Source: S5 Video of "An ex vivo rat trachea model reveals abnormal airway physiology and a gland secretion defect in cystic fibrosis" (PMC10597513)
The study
The authors open tracheae from wild-type and CFTR−/− (cystic fibrosis model) rats at least 6 months old, pin them on a gelatin sponge in culture, and measure airway surface liquid, mucus transport, cilia and glands.

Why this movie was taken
It is the wild-type example in a comparison with CFTR−/− tracheae. The explant was cultured for about 7 days, washed 72 h before imaging, then given carbachol (10 µM, 1 h), a cholinergic drug used to stimulate secretion. Imaging is micro-optical coherence tomography (µOCT): a label-free, greyscale cross-section in which brightness is reflected light, with no dye or marker. Single panel. The paper gives acquisition as 40 frames per second; no clock or scale bar is printed in the frames, and playback speed is not stated. No structures are labelled in the frames.

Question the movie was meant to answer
In a stimulated wild-type trachea, how deep is the liquid on the airway surface, do particles in the mucus layer move and how fast, and do the cilia beat?

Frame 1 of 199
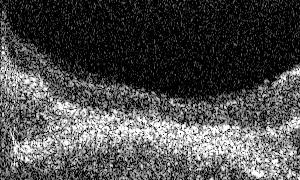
The airway wall works here as a self-cleaning surface. Ciliated cells beat in a thin periciliary liquid and propel the overlying mucus, which traps particles. Goblet cells and submucosal glands supply mucins, while epithelial ion transport, including chloride and bicarbonate exit through CFTR, draws in water and helps secreted mucus unfold. Carbachol acts on muscarinic receptors, raising calcium in secretory cells to drive gland fluid and mucin release. This wild-type explant, with working CFTR, therefore tests what a stimulated normal surface does: how much liquid it holds, whether mucus moves, and whether cilia beat.

At this moment the mucosa forms a concave surface beneath a weakly scattering lumen. A moderately scattering layer lines it and rests on a much brighter band. I read the lining as probably epithelium over collagen-rich lamina propria, but some or all of it could be particle-laden mucus, with the bright band then including the epithelium. No distinct air-liquid interface stands out, so I cannot yet assign liquid depth. Small bright scatterers sit at the luminal edge and could be mucus particles, cell tips or speckle. A single frame cannot show transport or beating; coherent drift of scatterers, or repeated flicker fixed at the cell surface, would separate them.

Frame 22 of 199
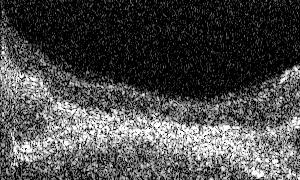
The stimulated surface is carrying material while its wall stays still. Over 21 frames (about half a second if each is one 40 Hz acquisition), bright scatterers at the luminal edge shift steadily from the trough toward and up the descending slope. One at the trough moves by about a fifth of the lining's thickness there, and one high on the slope by about a quarter. The deeper lining and the bright band keep their position, so this is not explant drift. The scatterers are probably particles or mucus clumps driven by cilia, although liquid flow alone could also carry them.

Taken together, these frames split the lining in two. A dim outer strip, about a third of the lining on the descending slope and a quarter at the trough, covers a brighter line and a thicker, stationary layer. By comparison with other airway µOCT (PMC3553101), the strip is probably the airway surface liquid with mucus and cilia, the thicker layer epithelium and the deep band lamina propria. Without a scale I cannot give the depth in micrometres, and cilia are not resolved yet.

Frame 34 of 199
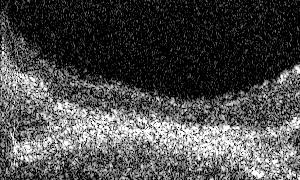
The surface goes on carrying particles on one side while fluctuating in place on the other. Over these 12 frames (about 0.3 s at 40 Hz), the scatterer at the trough creeps toward the descending slope by roughly a tenth of the lining's thickness, and the one high on that slope keeps climbing. Both continue the paths they were already on, as particles embedded in a moving mucus layer would.

On the rising slope, a bright cap stays at one site while its outline and brightness change from frame to frame; a smaller bump beside it also changes. Ciliary tufts bending through their strokes could do this, driven by axonemal dynein, as could mucus held there and jostled by cilia. Speckle adds to the flicker, so I cannot give a beat frequency.

The thicker layer and deep band do not travel with the particles, which favours stationary epithelium over lamina propria, with only the dim outer strip mobile. The outer strip shows no measurable thickening, so net secretion is not visible on this timescale.

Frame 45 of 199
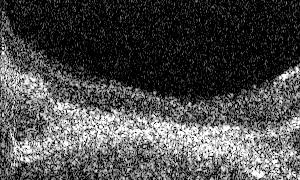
The mucus layer keeps moving toward and up the descending slope, with no wall movement. Over 11 frames (about 0.3 s at 40 Hz), the scatterer at the trough and another midway up that slope each advance by roughly a tenth of the lining's thickness, in the same direction. Several particles moving together over stationary tissue fit a sheet or film of mucus being transported better than separate loose debris.

On the rising slope, the cap stays at its site and keeps changing between compact and streaked shapes. Ciliary beating, or mucus tethered there and rocked by cilia, could reshape it, but the shapes change too irregularly between frames to give a frequency. Bumps elsewhere on that slope appear and vanish without forming a track, so I see transport only from the trough onward. Material on the rising slope may be moving across the imaged plane, or may lack particles bright enough to follow.

The outer strip and the epithelium beneath it keep their thickness, giving no sign of net secretion.

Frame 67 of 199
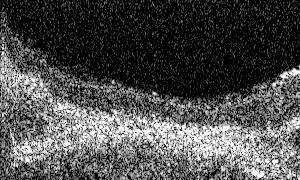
The surface shows transport and, at one fixed site, a rhythm that looks ciliary. Over 22 frames (about 0.55 s at 40 Hz), particles at the trough and midway up the descending slope each travel about a fifth of the lining's thickness in the same direction. One higher up the slope also advances.

Low on the descending slope, near the trough, a small protrusion flickers without moving, even though particles pass along the same surface. Its base brightens at frames 48, 53, 58 and 63, every five frames, or about 8 Hz if each frame is one 40 Hz acquisition. Dynein-driven beating of a ciliary tuft is the likely cause: the site is anchored, and the deep band does not share this rhythm. A beat too fast for the sampling could be aliased to this rate.

The cap on the rising slope also changes in place, ending as a broad ridge, but without a regular period. The outer strip does not measurably thicken, so net secretion is not visible.

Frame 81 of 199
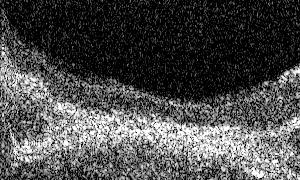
The ciliary rhythm continues beside moving mucus. At the fixed protrusion low on the descending slope, the base brightens at frames 68, 73 and 78, keeping the five-frame spacing seen before (about 8 Hz at 40 Hz). The bright point at its tip appears less regularly, present near frames 67 and 74 and gone between them, so its seven-frame gap is not the beat period. A tuft whose tip moves in and out of the imaged plane, or speckle at the tip, could explain why base and tip differ.

Higher on that slope, two particles continue upward; the clearest advances by about an eighth of the lining's thickness over these 14 frames (about 0.35 s at 40 Hz). The particle followed from the trough fades from view, perhaps by leaving the imaged plane.

The cap on the rising slope keeps changing shape in place, as anchored cilia or tethered mucus would, but has no clear period. The epithelium and deep band stay put, and no net secretion is visible.

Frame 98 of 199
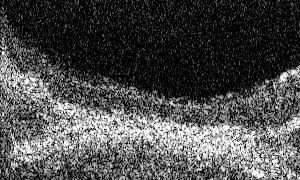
Cilia and mucus both remain active. On the descending slope, a particle midway up and another just above the flickering site travel upward by about a sixth to a fifth of the lining's thickness over 17 frames (about 0.4 s at 40 Hz). They keep the direction and roughly the speed of the earlier particles, so the surface is being cleared one way rather than rocked back and forth.

At the fixed site near the trough, the base brightens around frames 84, 89 and 93, still close to five frames apart and near 8 Hz. This repetition makes a beating ciliary tuft the best reading.

The cap on the rising slope also looks like genuine motion: it goes from a streak to patches and regathers in place, while equally bright spots in the deep band change far less between frames. It has no clear rhythm of its own, perhaps because several tufts, or mucus rocked by them, overlap there. The outer strip keeps its thickness, so net secretion remains undetected.

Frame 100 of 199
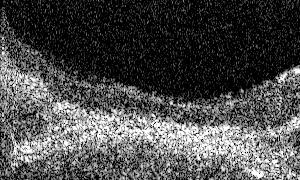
The surface at the cap on the rising slope moves quickly, changing shape between successive frames (about 25 ms each if every acquisition is shown). It goes from compact patches to a broken ridge and then to a smooth, slanted streak without leaving its site, while the deep band barely changes. Ciliary tufts sweeping through part of a stroke would reshape the edge this fast, as would tethered mucus rocked by them. At the roughly 8 Hz of the fixed site near the trough, two intervals cover less than half a cycle, so no return is expected here and this short stretch gives no frequency for the cap.

The particles on the descending slope would move too little between these frames to be measured separately, so nothing here changes the view that mucus is travelling up that slope. Bumps that vanish and appear elsewhere on the rising slope are not linked by a path, and cannot be called transport. The outer strip keeps its thickness.

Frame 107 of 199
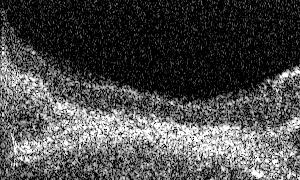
The surface keeps beating and clearing, but the cap does not set the rhythm. On the rising slope, the cap goes through compact, clumped and streaked shapes over these seven frames (about 0.18 s at 40 Hz). Similar-looking outlines recur, but frames five apart are no more alike overall than other pairs, so I would not read an 8 Hz cycle from the cap. Several tufts out of phase, tethered mucus, or speckle that changes with every frame could mix together there.

The fixed site low on the descending slope is a better guide: its base brightens at frames 100 and 104–105, again about five frames apart and consistent with a tuft beating near 8 Hz.

On the upper part of that slope, a particle near the outer edge of the translucent strip advances slightly, continuing in the same direction as earlier ones. Its position at the outer edge fits cargo riding on the mucus above the cilia. The epithelium and deep band stay in place, and net secretion is not visible.

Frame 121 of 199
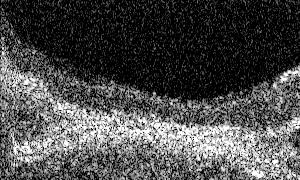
Mucus travels past an anchored site that keeps beating. On the descending slope, two particles, one of them at the outer edge of the translucent strip, climb by about an eighth to a seventh of the lining's thickness over 14 frames (about 0.35 s at 40 Hz). Near the trough, the bright point on the same edge does not move with them; its base brightens at frames 110, 115 and 120. An anchored reflector repeating every five frames, about 8 Hz at 40 Hz, is what a ciliary tuft beneath moving mucus should look like, so its staying put is no argument against transport.

The cap on the rising slope goes from clumped to compact, then to a streak, separate clumps and a broken ridge, with no period I can identify. Overlapping tufts, or mucus rocked irregularly by them, could blur one.

Beneath the cap, the weakly scattering pocket is unchanged apart from small fluctuations. It could be a vessel or gland lumen, or shadowing, and shows no sign of discharge. The outer strip keeps its thickness.

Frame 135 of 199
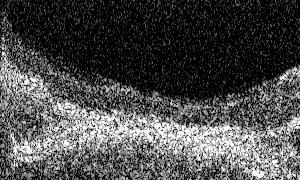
The surface keeps clearing mucus in one direction, and the fixed site stays rhythmic. Over 14 frames (about 0.35 s at 40 Hz), the particle at the outer edge of the strip moves farther up the descending slope by about an eighth of the lining's thickness or slightly more. A fainter scatterer at the foot of the rising slope probably moves the same way, toward the trough, which suggests that the moving layer starts on that side.

The tuft-like site near the trough brightens at its base at frames 126 and 131, still five frames apart (about 8 Hz at 40 Hz).

On the rising slope, a small bump below the cap is bright, gone, then faintly back at the same spot after five frames in all, while the cap moves through streaks and clumps without repeating on schedule. One return is too little to add another beat measurement.

The dark pocket below the cap neither grows nor empties consistently, giving no support for gland discharge, and the outer strip keeps its thickness.

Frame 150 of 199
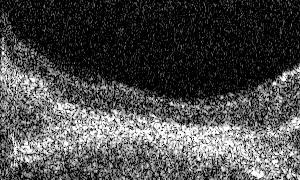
Transport continues although the rhythm is now less even. Over these 15 frames (about 0.4 s if playback shows every 40 Hz acquisition), two particles on the descending slope move upward by about a ninth to a seventh of the lining's thickness, keeping the earlier direction. The one at the outer edge has been followed through several stretches, so a chance run of speckle is unlikely.

The fixed site near the trough brightens at uneven intervals here, with its strongest return at frame 147. The tuft may be changing amplitude or phase, or leaving the imaged plane slightly, while mucus keeps moving because many other tufts share the work.

The cap on the rising slope goes from a streak to clumps, a blunt ridge, a compact knob and back to clumps in place. One pair of shapes five frames apart is alike and others are not, so it gives no steady beat. Neighbouring tufts out of phase, or tethered mucus, could produce this. Deep band and outer strip hold steady, with no net secretion.

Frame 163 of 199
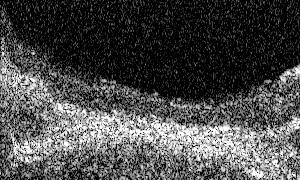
The mucus layer keeps carrying several particles up the descending slope. Over 13 frames (about 0.3 s if playback shows every 40 Hz acquisition), the one at the outer edge and another newly followed midway up each advance by about an eighth to a sixth of the lining's thickness. Their shared direction, and the stillness of the tissue below, again point to a mucus film gliding over anchored cilia.

The bright point near the trough is at the same place at start and end, as expected of an anchored tuft, but its rhythm is weak in this stretch.

On the rising slope, the patch at the cap's lower end and a bump slightly farther down are sometimes bright alternately. A tuft swinging between two positions could do this, but so could two neighbouring tufts, and one sample shows both. The cap itself changes from clumps to streaks to a broad, blunt shape without a steady cycle.

The outer strip does not thicken, so secretion adding to the liquid is not visible.

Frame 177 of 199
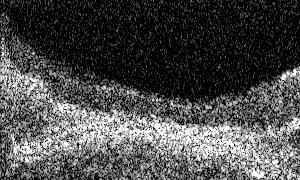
The mucus is probably still moving, but this stretch shows it less clearly. Over these 14 frames (about 0.35 s if playback shows every 40 Hz acquisition), particles already followed on the descending slope lie on the continuation of their upward paths. They are now faint, and this stretch alone would not give a reliable speed. Fading particles may be leaving the imaged plane; it does not show that transport has slowed.

The tuft-like site near the trough also dims, with no clear five-frame return. A pause in beating, a slight change in the tuft's angle, or loss of signal could each cause this.

The cap on the rising slope tightens from a blunt mass into a streak, becomes diffuse, turns blunt again and ends as a broken streak, all in place. Tufts changing phase, or tethered mucus rocked by them, remain likely. The bump below it does not return clearly, leaving its earlier swing no better supported than separate flickering sites.

The deep band and outer strip hold steady, so neither net secretion nor wall movement shows.

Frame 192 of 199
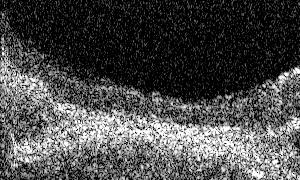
The surface again shows a particle carried on the descending slope and flicker at its anchored sites. Over these 15 frames (about 0.4 s if playback shows every 40 Hz acquisition), a particle midway up that slope advances by about a ninth of the lining's thickness in the usual direction. This supports reading the previous stretch as poor visibility rather than a stop in transport.

The fixed site near the trough brightens strongly again, at frames 179, 185 and 189, with a smaller rise at 181. The main returns are four to six frames apart, close to the earlier rhythm but uneven, so a tuft is probably still beating there.

On the rising slope, the cap goes from a broken streak to patches, a smooth ridge and clumps without a regular cycle. A bump below it stands out near start and end at almost the same spot, which partly restores the case for an anchored flickering site there, though speckle could repeat too.

The epithelium, deep band and outer strip keep their places and thickness, so net secretion is not visible.

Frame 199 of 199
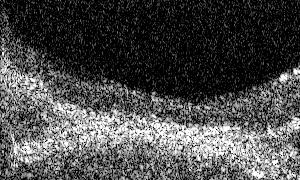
The airway surface ends the movie still active. At the fixed site near the trough, the base brightens at frames 193 and 198, five frames apart, in keeping with the rhythm of nearly 8 Hz it showed earlier if playback is at 40 Hz. The cap on the rising slope goes through clumps, a streak, a compact clump and a broad ridge in these seven frames (about 0.18 s). Similar outlines recur, but five-frame pairs are no more alike than other pairs, so the cap supports rapid local motion rather than a beat rate. Tufts out of phase and tethered mucus remain possible.

On the descending slope, a particle at the outer edge advances only slightly in this short stretch, along the path it has followed for much of the movie. Mucus is therefore still being carried away from the trough.

The translucent strip and the epithelium below it are as thick as at the start to within small measuring error. Liquid is present and carrying particles, but any secretion has not visibly deepened it over about 5 s.

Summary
In a healthy airway, secretory cells and glands supply mucins and fluid, CFTR-dependent ion transport hydrates them, and ciliated cells propel the mucus. This movie shows the last part of that machinery for about 5 s, if all 199 frames are successive 40 Hz acquisitions. A dim outer strip, probably airway surface liquid with mucus and cilia, lies over stationary epithelium and a bright lamina propria.

Bright particles in the strip travel from the trough up the descending slope throughout, one after another and in one direction, while the tissue beneath stays still. Among them, a fixed site near the trough brightens about every five frames, most regularly from about frame 44 to 131 (1.1–3.3 s), as a beating ciliary tuft would. The cap on the rising slope changes shape from frame to frame in place, without a clear period. The strip does not measurably thicken, the wall does not contract, and the weakly scattering pocket below the cap stays as it was; gland discharge is not seen.

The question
Particles do move. Those followed best advance about 0.8–1% of the lining's trough thickness per frame, so about one lining thickness in 3 s at 40 Hz. There is no scale bar. If the field is 0.24–0.5 mm wide, as in other airway µOCT studies (PMC11444503, PMC3553101), this would be roughly 7–19 µm/s, which is only a guess; movement across the imaged plane is missed.

The cilia probably beat: the fixed site shows 7.4–8 Hz, not shared by the tissue below. Playback speed is uncertain and a faster beat could be aliased. The cap does not give a rate.

Liquid depth can be given only in relative terms: the outer strip is about a third of the lining's thickness on the descending slope and a quarter at the trough. Its outer boundary is probably the air-liquid interface, but where mucus ends and periciliary liquid begins is not resolved.

In the paper's CFTR−/− clip taken after carbachol, fixed surface sites oscillate but I could find no particles carried along the surface; a vehicle-treated wild-type clip does show them. One clip each, without an unstimulated partner here, cannot prove that CFTR or carbachol makes the difference.

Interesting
1. Transport seems to slow toward the top of the descending slope. One particle covers less distance per frame as it nears the edge of the field, while those lower down keep a steadier speed. Thicker mucus, fewer active cilia or a turn out of the imaged plane could explain it. Confidence is low to moderate; volumetric imaging with particle tracking would test it.

2. The rhythm at the fixed site may drift. It is nearer 8 Hz early and 7.5 Hz later, then becomes irregular after about frame 150, while mucus keeps moving. Cooling, changing load or a small shift of the tuft relative to the imaged plane could each do this. Confidence is low because this is one site; faster imaging of many tufts at controlled temperature would separate these.

3. The cap moves locally but carries nothing that I can follow. Its signal changes much faster than that of equally bright deep tissue, so something there is moving, yet no particle track leaves it. Uncoordinated tufts, tethered mucus or transport across the plane are all possible. Phase mapping before and after gentle mucus removal would distinguish them.

